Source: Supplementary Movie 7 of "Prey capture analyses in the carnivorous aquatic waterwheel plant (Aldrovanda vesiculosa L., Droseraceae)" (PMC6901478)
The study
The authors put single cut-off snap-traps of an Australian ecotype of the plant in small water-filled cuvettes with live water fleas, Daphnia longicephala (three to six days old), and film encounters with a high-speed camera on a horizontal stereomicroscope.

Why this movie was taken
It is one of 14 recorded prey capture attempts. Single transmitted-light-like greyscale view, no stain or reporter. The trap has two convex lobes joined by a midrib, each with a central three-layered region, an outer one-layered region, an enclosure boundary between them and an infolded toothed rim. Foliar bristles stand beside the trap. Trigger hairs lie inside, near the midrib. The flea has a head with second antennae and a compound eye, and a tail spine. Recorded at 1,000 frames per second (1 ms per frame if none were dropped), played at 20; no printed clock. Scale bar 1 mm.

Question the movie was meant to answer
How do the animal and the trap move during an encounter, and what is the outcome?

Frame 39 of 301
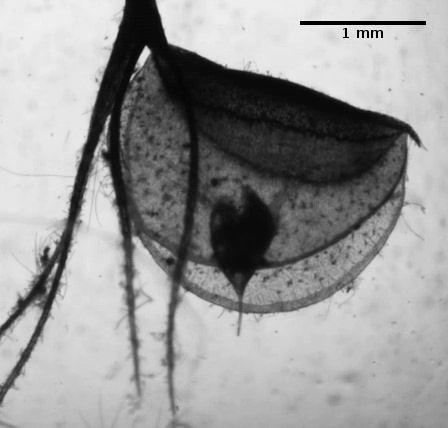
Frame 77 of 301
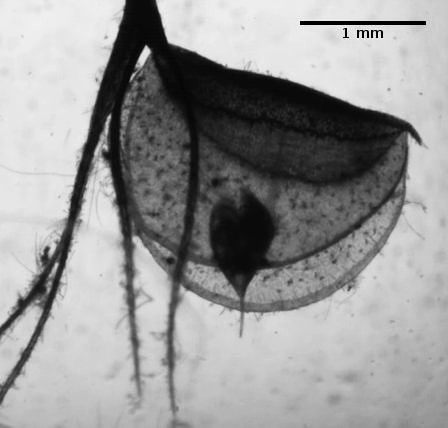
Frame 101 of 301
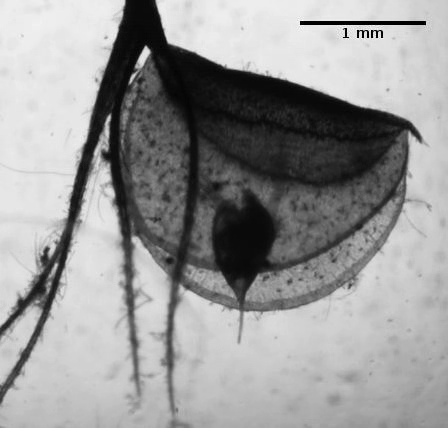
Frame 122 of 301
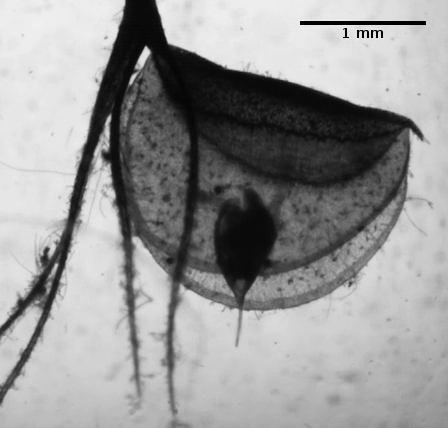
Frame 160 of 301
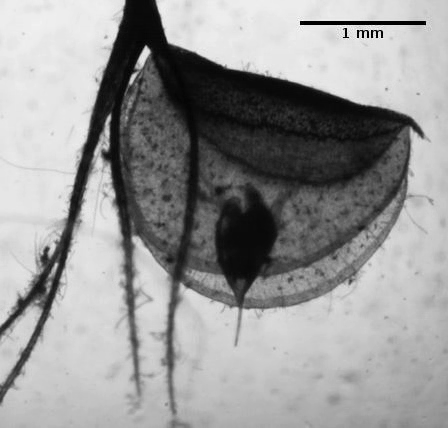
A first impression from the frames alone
The trap closes slowly and by a small amount. Seen in the frames: the midrib tip starts to lift near frames 55-60, moves mainly between frames 70 and 145, decelerates and holds. According to the notes, its total travel is almost 0.08 mm, the middle 80% takes about 85 ms, and the projected gap falls from about 0.36 to 0.26-0.27 mm. The notes give about 20 ms and 0.22 mm for two companion side views. Established knowledge: closure depends on motor-cell turgor change, midrib bending and amplification by the lobes. Inference: the flea may load the lobes, the trap may have started partly closed or been weakly excitable, or this viewing angle may hide much of the travel. Viewing angle could shrink the distance but would not by itself lengthen the duration, so the slow timing is the more informative anomaly.

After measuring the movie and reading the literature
Slow, stalled trap closing around a wedged flea
This waterwheel-plant trap moves several times more slowly than three of five comparison traps and is still partly open around a wedged water flea when the clip ends, but the authors already list it as a slow outlier (77 milliseconds) and picture it fully shut later.

First, what could not be tested: why this trap is slow. No file shows the same trap with and without a flea, load and turgor were not measured, and each trap was filmed once.

What is seen is solid. The midrib rests until about frame 50, lifts slowly from 60, makes most of its travel by 145 and then creeps. The rise is 56 um by frame 145 and 68 um by 301, over a scatter of 0.12 um; 10-90% of the main phase takes 68 ms, or 118 ms with the creep. The gap between the rims shrinks from about 0.39 to 0.28 mm by frame 160 and is still 0.26-0.28 mm at the end. Drift and repeated frames do not explain this.

Of five companions timed, three are fast (Movie 3, 19 ms; Movie 6, 18 ms; Movie 4, about 12 ms for its first phase) and two are slow (Movie 5, 57 ms; Movie 14, at least 61 ms). "Small amount" is the weaker half of the finding: the midrib rises only 0.11 mm in Movie 6, distances depend on view, and starting gaps differ.

Does the wedged flea cause the slowness? Four of the six movies have wedged prey: two slow (5, 7) and two fast (4, 6). In Movie 4 the flea appears to span the lobes before they move, yet they snap and stay ajar. So wedging is not sufficient. Movie 14 is slow with its prey outside by the authors' table, though other fleas overlie the view. Against this reading, Movies 4 and 6 start wider open and may move freely before meeting resistance. I favour a sluggish trap that then stalls on the flea, at about even odds.

The paper reports most of it. Table 1 lists 77 ms for PCA 7, an outlier beside PCAs 5 and 14. The authors name algae for all three and clamped prey for PCAs 5, 7 and 9, and describe PCA 7's flea being turned and pushed deeper until the trap shut. Figure 2 shows the shut trap, a state after the last frame of this file. "Closes by a small amount" therefore describes a first stage in a clip that ends early. How 77 ms relates to the 0-5 degree criterion is unclear, though it resembles the main phase seen here.

All five figures and the supplement were opened. The nearest outside paper opened is on Venus flytraps, with slow, sometimes incomplete seedling closure. What remains new is a minor comparison across six movies.

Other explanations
1) The flea sets both the time and the distance (the authors' clamping statement for PCAs 5, 7, 9). For: 2 of 4 opened wedged movies are slow, and the flea tilts as the lobes move. Against: Movies 4 and 6 are fast while wedged; Movie 14 is slow with prey outside. 0.3. 2) Algal drag alone, for both time and distance. For: the authors' text for all 3 outliers. Against or neutral: few filaments are evident on the lobes here (by eye); algae were not scored. 0.12. 3) Narrower start. Starting gap 0.39 mm here, about 0.25 mm in Movie 3 and roughly 0.8 mm in Movie 6 (the last from an ambiguous edge). Movie 3 starts narrower and is still fast, so a small gap alone does not make closure slow; it may help explain the small amount. 0.05. 4) Viewing angle: can shrink distances, not stretch time; may contribute to the small projected amount. 5) Dropped or rescaled frames: the independent 77 ms in Table 1 argues against it. 0.03.

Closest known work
PMC6901478 (source, opened): the same event, the same slowness and both candidate causes. Left as new: only the midrib and gap curves, the residual gap at file end, and the side-by-side point that Movies 4 and 6 are wedged but fast. PMC4902084 (opened at selected passages): Venus flytrap seedlings close much more slowly and sometimes incompletely; adult lobes are often asynchronous; asynchrony in Aldrovanda is called unlikely but untested. Different species, no wedged prey. PMC9330566, PMC9353449, PMC9478607: search abstracts only, not opened. The source's refs 8 and 11 on Aldrovanda mechanics were not found in the searches and not read, so prior reports there are not excluded.

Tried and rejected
Template tracking of the tip showed compression steps; replaced by edge tracking. Mid-midrib template slid along the edge; discarded. Automatic scale-bar detection failed for Movie 6; about 101 px read from the frame; the same approximate value was used for Movie 4. An earlier statement that the comparison views start at a similar opening was measured and is wrong: about 0.25, 0.39 and roughly 0.8 mm. Midrib travel here (0.07 mm) is not far below Movie 6 (0.11 mm), which weakens "small amount" as an anomaly. A first look for Movie 14 gave only onset; the added measure is a lower bound. Asynchronous lobes considered, not claimed.

